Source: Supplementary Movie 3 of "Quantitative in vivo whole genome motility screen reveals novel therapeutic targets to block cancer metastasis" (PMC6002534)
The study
The authors inject human HEp3 epidermoid carcinoma cells into shell-less (ex ovo) chicken embryos, film the colonies they form in the chorioallantoic membrane (CAM), and use shRNAs to study genes that may affect tumour cell motility in living tissue.

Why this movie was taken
It is part of the follow-up on one gene, KIF3B (a kinesin motor component), looking at cancer cells in their collagen-rich surroundings. Left panel: cells with control (scramble) shRNA. Right panel: cells with a KIF3B knockdown shRNA (Kif3bsh1). Intravital two-photon imaging of metastatic lesions; tumour cells carry GFP and collagen fibres are imaged by second harmonic generation (SHG). No colour key is given; cells appear bright cyan to white and the fibrous background blue-violet. The clock runs from 0 to 150 min over 16 frames, about 10 min apart. Scale bar given as 100 µm.

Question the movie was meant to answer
How do control and KIF3B-knockdown cells behave within the lesion and in relation to the surrounding collagen fibres?

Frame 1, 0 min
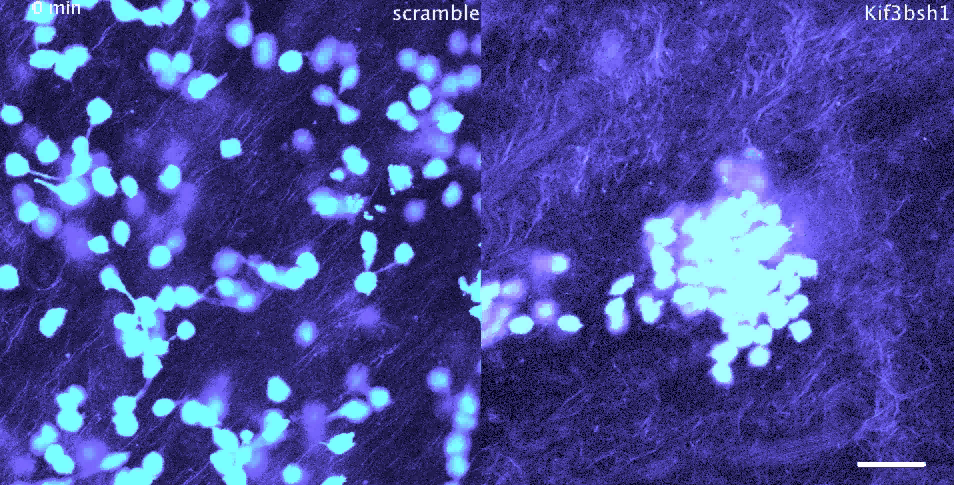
Human HEp3 carcinoma cells have formed lesions in the stroma of the chick CAM, a vascularised membrane whose collagen both obstructs migrating cells and gives them something to grip and follow. GFP fills the tumour cells, while SHG arises from ordered fibrillar collagen without any label. To leave a colony, a cell generally has to polarise, extend a protrusion, adhere to matrix and pull its body through. KIF3B is a kinesin-2 subunit that, in other cells, helps carry cargo outward along microtubules, including adhesion and polarity proteins. The knockdown therefore probably tests whether such transport supports invasion.

The two lesions already differ. Control cells are scattered through the stroma as single cells, short chains and small groups, with blurred cells lying at other depths. Several taper into thin processes that reach toward neighbours, either leading protrusions or tails left by separating cells. Fine collagen fibres run roughly parallel between them. Most KIF3B-depleted cells instead sit in one compact mass with few visible long processes, although some lie apart on one side; in this imaging plane, wavier collagen is clearest at some distance from the colony. In this model each colony grows from one extravasated cell, and a compact colony marks reduced motility (PMC6551637). The arrangement therefore records earlier growth and dispersal, so it suggests poor escape but cannot yet show motility. Saturated GFP also hides cell borders inside the mass.

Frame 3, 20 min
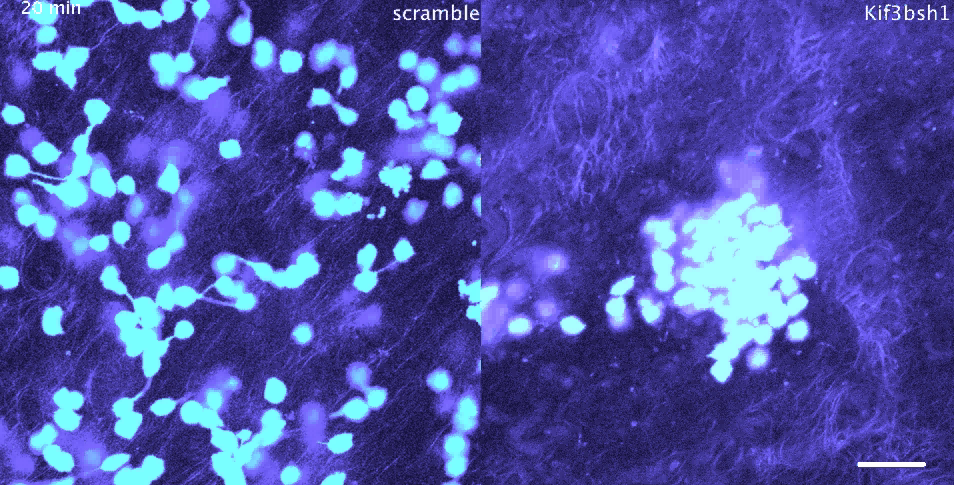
Over these 20 minutes most control cells change shape while holding their positions, but one already pulls itself along. A teardrop-shaped cell joined to its neighbour by a tapering stalk draws in toward it, its rear advancing about 18 µm, more than half a cell width. Actomyosin contraction against an adhesion that holds would explain this. In a small clump elsewhere, one cell pushes a point about 15 µm out into open stroma. Another cell goes from rounded to angular and then tapered, probably as its actin cortex remodels and it polarises; a partial change of focus could exaggerate this. The thin links between chained cells persist, and one between two neighbours looks thicker. They are therefore fairly stable, perhaps tails held by adhesions or drawn-out cell-cell contacts. A beaded, irregular cell with fragments beside it may be blebbing or dying.

The KIF3B-depleted mass keeps its outline, and no cell clearly leaves it. Its outlying cells also stay near their starting positions. Curved collagen bands that appear around it, some perhaps bordering vessels, came into view as the imaging depth shifted, so they are not evidence of matrix remodelling.

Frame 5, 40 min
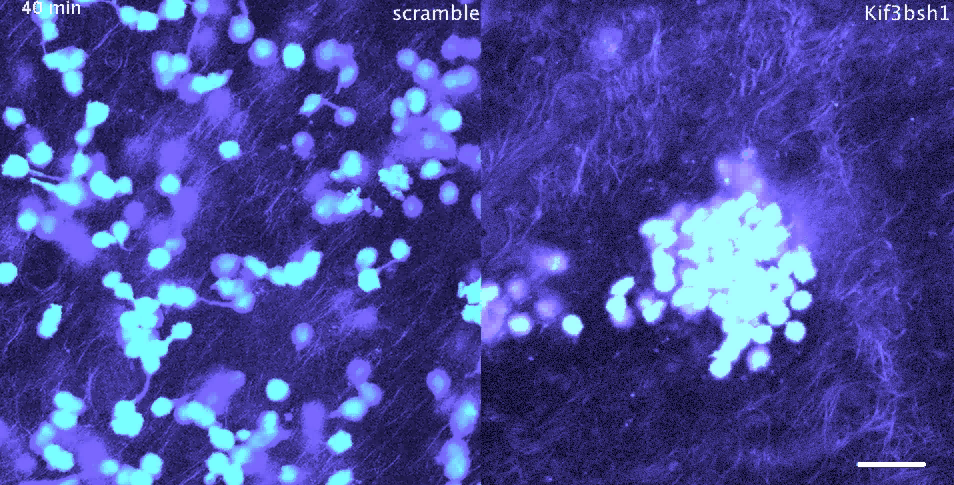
One control cell now completes a protrude-then-pull step while most others stay anchored. In a small clump, the cell that had sent out a point moves its body into it and by 40 min has rounded up beyond its neighbours, still touching them. The teardrop cell also closes up against its neighbour, having nearly used up its stalk. In a linked pair, a cell shifts by less than its own width and narrows while the thread to its neighbour lengthens. It is probably pulling against a persistent adhesion or tail, so the threads seem able to stretch without breaking. Many control cells dim together by 40 min yet keep their positions, which fits a shift in imaging depth better than GFP loss or death. The beaded cell remains irregular without travelling, and a nearby cell now looks ragged too. Blebbing or fragmentation is possible, but the change in focus prevents a firm diagnosis.

The KIF3B-depleted mass again keeps its outline, including its small tip of cells, and nothing detaches. The curved collagen bands partly fade, supporting a depth effect over remodelling. The control steps are short and few, so this interval hints at a motility difference without establishing one.

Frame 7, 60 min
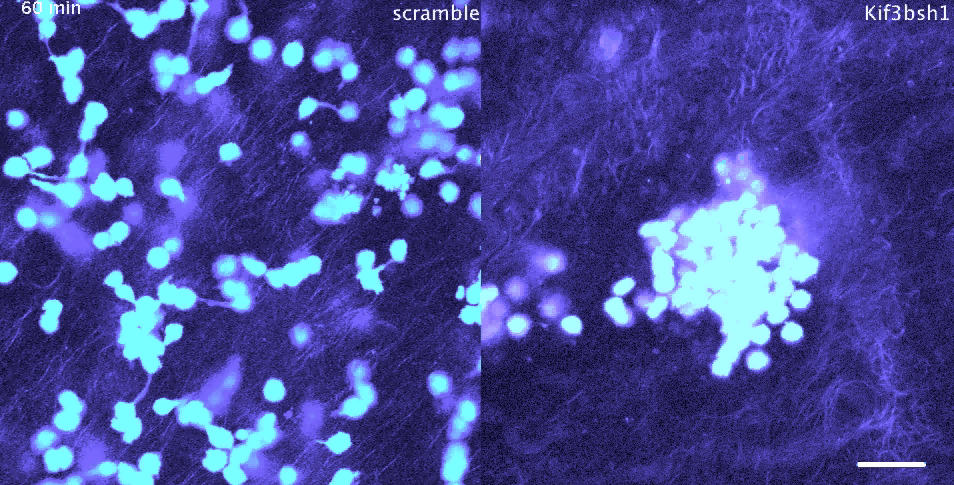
The control cells are turning over their protrusions, and a few convert contraction into short travel. One member of a touching pair pulls in a curved tail, which is a stub by 50 min and gone by 60 min, leaving a smooth cell. Nearby, a cell still round at 50 min develops a tapered point by 60 min, and another sends out a thin process. A satellite cell tethered to the compact group is drawn about 15 µm toward it, half a cell width. Actin assembly and actomyosin contraction probably drive these movements, while the longer threads between chained cells persist, so short processes seem more labile than these links. Many dimmed cells are bright again in place, supporting a focus shift over GFP loss. One of the two irregular cells is breaking up into small granules, which makes fragmentation, probably death, more likely for it. The other has a knobbly edge with granules beside it but a largely intact body, so its fate is open.

The KIF3B-depleted cells remain rounded, and the mass keeps its outline. Two outlying cells separate slightly, by less than a cell width, so these cells are not completely immobile, but none shows a comparable long process.

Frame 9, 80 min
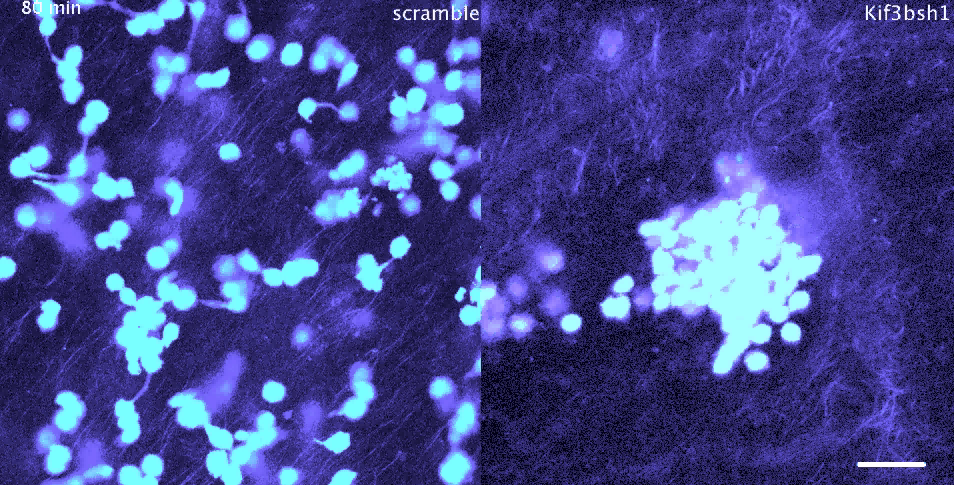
The control cells keep cycling through polarised and rounded shapes, with little sustained travel. One cell that carried a sharp point at 60 min has drawn it in and is compact by 80 min. Elsewhere a rounded cell tapers to a point, another curves and elongates, and a third carries a more distinct thin process. The satellite cell joined to the compact group by a short neck closes up against it between 70 and 80 min, probably because contractile actomyosin shortens the neck while its adhesions hold. The longer threads persist, so some links still outlast the short protrusions. One irregular cell remains a cluster of granules, which favours death over reversible blebbing; its knobbly neighbour keeps a mostly solid body.

The KIF3B-depleted mass again sheds no cells. The dark gap between it and a column of cells along its flank begins to fill, either because cells close ranks or because others come into focus. One of its outlying bodies changes from oblong to broad and two-lobed, perhaps two overlapping cells shifting, so these cells can still deform. The surrounding collagen fades while the saturated mass stays bright; a change in depth or display level is likelier than matrix breakdown.

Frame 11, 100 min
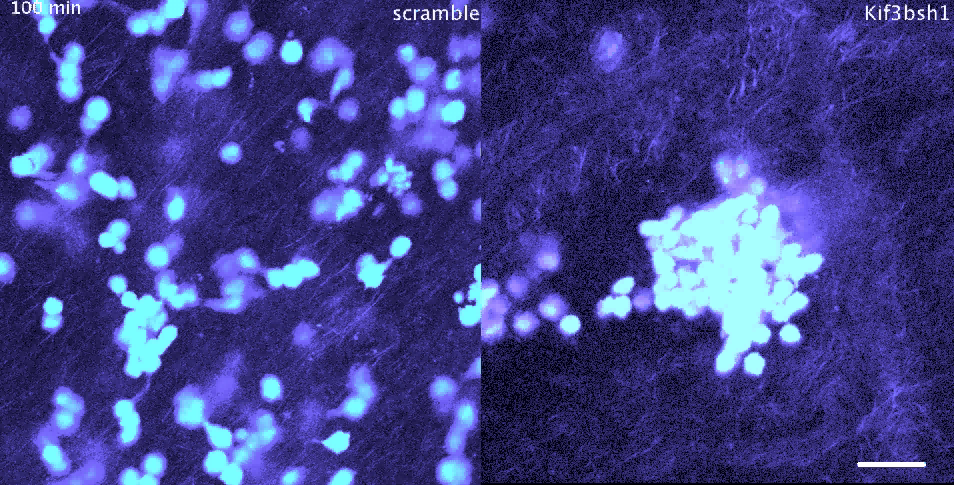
Control cells diverge here: one gives up its elongated shape in place while another starts to advance. A curved, elongated cell beside the chained group becomes angular by 90 min and a short oval by 100 min, staying within about a cell width of its place. Actomyosin contraction after weakened adhesion could cause this, though tilting out of the focal plane could exaggerate it. Near a thread-linked pair, a teardrop cell lengthens its pointed process by about 15 µm toward the thread, and its body follows by roughly half a cell width. It moves roughly along the local fibre direction, as contact guidance would predict, though no grip on a fibre can be seen.

The pair's thread still joins both cells at 90 min. At 100 min only a faint part can be followed from one cell to where the newcomer's tip arrives. Many control cells dim together, so loss of focus is as likely as breakage. Other long links persist, though fainter. One earlier granular cell remains broken up, still favouring death.

The KIF3B-depleted mass releases no cells and its flank gap keeps filling. The two-lobed outlying body stretches further from the mass, probably two cells sliding past each other, while other outliers stay rounded and nearly still.

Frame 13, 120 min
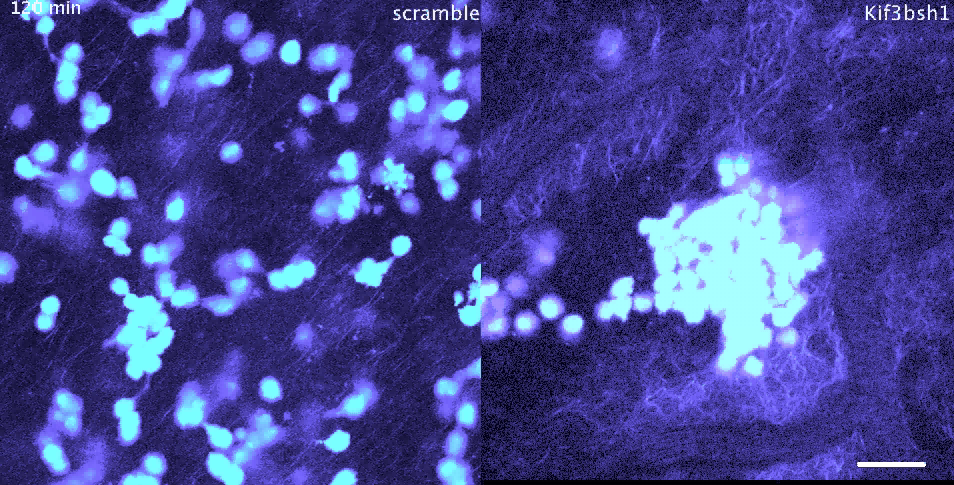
One control cell is now travelling behind its protrusion while its neighbours remodel where they sit. The teardrop cell's process touches the linked pair's thread at 110 min, broadens, and takes in much of the cell body by 120 min, probably as contraction at the rear pushes the contents into an anchored front. The thread is visible again at 110 min, so it had not simply snapped. One member of that pair, irregular and tailed at 100 min, is smooth and round by 120 min, so it was not fragmenting. A round cell becomes a group of two or three lobes; division is possible, but so is a neighbour from another depth moving into view. Several long links persist, and the granular cell stays broken up, still favouring death.

The KIF3B-depleted mass keeps its outline, and its outlying cells hold their places without extending long processes. A wavy collagen mesh emerges along its lower flank while a nearby cell dims and others brighten, so a depth shift, rather than new deposition, probably exposes it. Collagen thus lies close to the colony, at least in projection. Lack of nearby fibres is therefore unlikely to explain its cohesion, though whether the cells grip this mesh cannot be seen.

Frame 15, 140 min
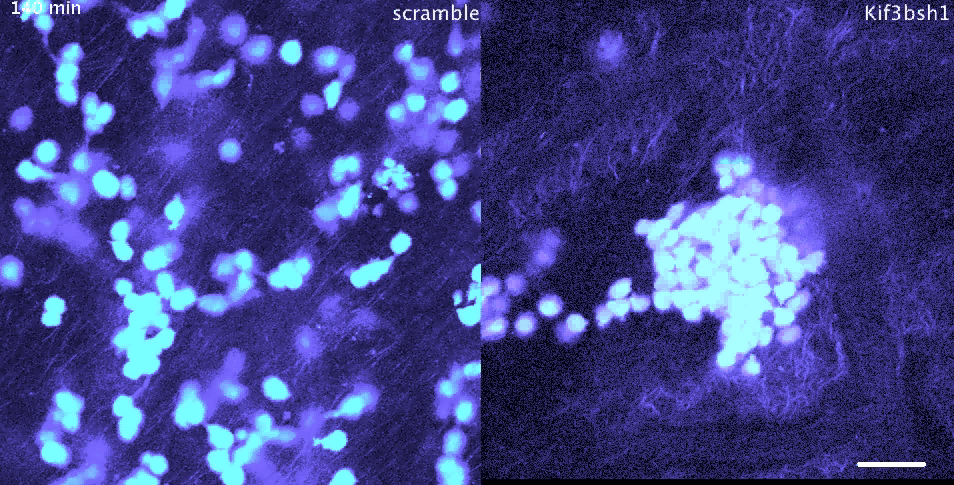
One control cell completes a real, if short, journey while others cycle protrusions in place. The teardrop cell's body settles between the two linked cells by 140 min, about 40 µm, or well over a cell width, from its place at 80 min, roughly along the fibre direction. Another cell follows close behind, so part of this shift could be one body emerging from beneath another. An isolated smooth cell becomes pointed at both ends by 130 min, then carries a ragged, beaded tail by 140 min. Opposing adhesions or a retracting rear could explain this, although early blebbing is possible. A pointed process on the compact group's flank is gone by 140 min, probably withdrawn, though it could have left focus. The two cells that had closed together earlier stretch as one body along the link to a third, roughly parallel to nearby collagen, which fits guidance by the fibres but does not prove it.

As the signal saturates less, the KIF3B-depleted mass resolves into many rounded, tightly packed cells, supporting real cohesion over mere glare. It releases none. A dimmer body appears beside one outlying round cell, more likely a second cell at another depth than a new process. The adjacent collagen mesh dims with the colony, giving no evidence of breakdown.

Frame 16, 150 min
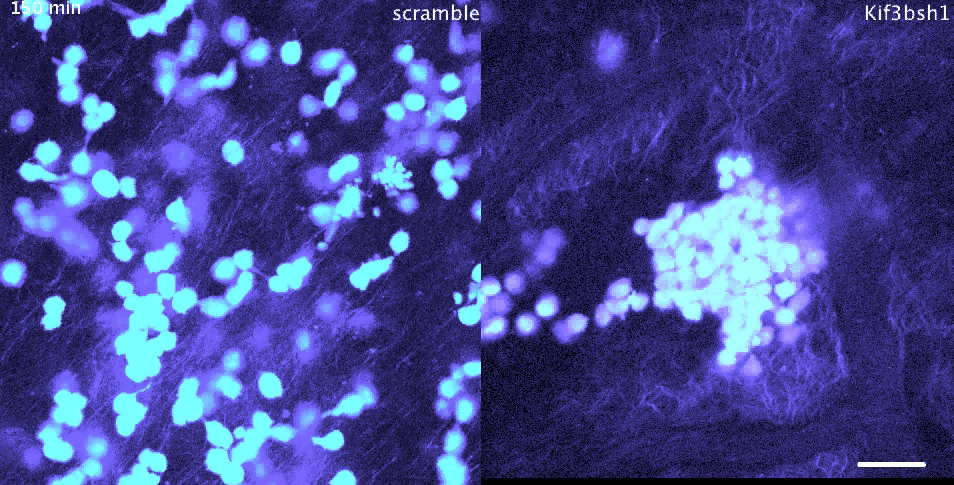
One of the control lesion's long links breaks. The thread that had joined a chain cell to a clump of three for at least an hour, and had looked thinnest in its middle, is now two stubs about 26 µm apart, one on each cell, while both cells stay put. It probably gave way at its weakest point and recoiled, showing that these links last long but not indefinitely. The thread below the compact group is also thin and beaded, with its upper end hard to follow, so it may be failing too or partly out of focus. A knobbed process appears beside the group with the knobbly cell, either a fast protrusion or one newly in focus. The isolated cell's ragged tail is much reduced, which fits retraction better than progressive fragmentation, while the granular cell stays broken up. Many control cells brighten together, again suggesting a depth shift.

The KIF3B-depleted mass releases no cells, and its outlying cells barely move. Collagen sharpens around it without clear rearrangement. Over 150 min, then, most cells in both lesions stay near their places, but only control cells are seen to follow protrusions over about a cell width. This fits a need for KIF3B in motility without proving it.

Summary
HEp3 cells invade the CAM by polarising, extending protrusions, gripping collagen and pulling their bodies forward. KIF3B, a kinesin-2 subunit, probably supports this by carrying cargo along microtubules; in macrophages KIF3A/KIF3B is reported to help deliver the collagen-cutting protease MT1-MMP (PMC9355896). No transport is visible here. At 0 min the control cells are already scattered as single cells, chains and groups among roughly parallel fibres, while most KIF3B-depleted cells form one compact mass. Through 150 min, control cells taper, round up and withdraw short processes, probably through cycles of actin assembly and actomyosin contraction. Most stay near their places: cells followed throughout shift by a median of about 12 µm. A few travel about a cell width (roughly 30 µm), drawing in along a stalk (0–40 min), moving into a protrusion (20–40 min) or advancing about 40 µm behind one (80–140 min). Threads between cells persist for tens of minutes, and one clearly breaks by 150 min. The depleted mass releases no clear escapee, and gaps along its flank fill; its few traceable outliers shift by no more than about half a cell width. Collagen appears and fades around it as imaging depth shifts, without evidence of remodelling.

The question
The movie answers this partly. Control cells are dispersed, and many extend processes, some roughly along nearby fibres (0, 80–140 min). KIF3B-depleted cells are mostly rounded and cohesive, and no cell clearly leaves the mass from 0 to 150 min. Collagen lies close to that mass from 110–120 min, at least in projection, so absence of fibres is unlikely to explain its cohesion. The dispersal difference predates filming. Protrusion-led travel is seen only in controls, but far more control cells can be followed, so the difference in migration is suggestive. A companion movie of the same knockdown shows the same contrast of scattered and compact colonies. One lesion per condition here, one hairpin, focus shifts and unresolved cell–fibre contacts prevent a firm causal conclusion.

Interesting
First, long threads between control cells outlast the short protrusions, and one that breaks by 150 min leaves a stub on each cell. They could be adhesive tails, or cell-cell bridges such as the nanotubes described in squamous carcinoma (PMC5400557). Their persistence is fairly certain, their identity is not. Membrane, actin and tubulin labels, with laser cutting to reveal tension, would distinguish these.

Second, one control cell stays a cluster of granules in place from 40 to 150 min, having been irregular at 0 min. Death with slow clearance is likely, and the retained GFP suggests membrane-bound fragments. A knobbly cell beside it keeps a mostly solid body, so it need not share that fate. Annexin V or a caspase reporter, with labelled chick macrophages, would test this.

Third, several outlying depleted cells form a loose row beside the mass, in a region with little SHG, clearest at 120–150 min. They may occupy a vessel, a perivascular path or a tissue gap that permits spread without gripping fibres. This is a weak inference, since SHG misses disordered matrix and fibres at other depths. Vessel dye with deep z-stacks, in several lesions, would test it.

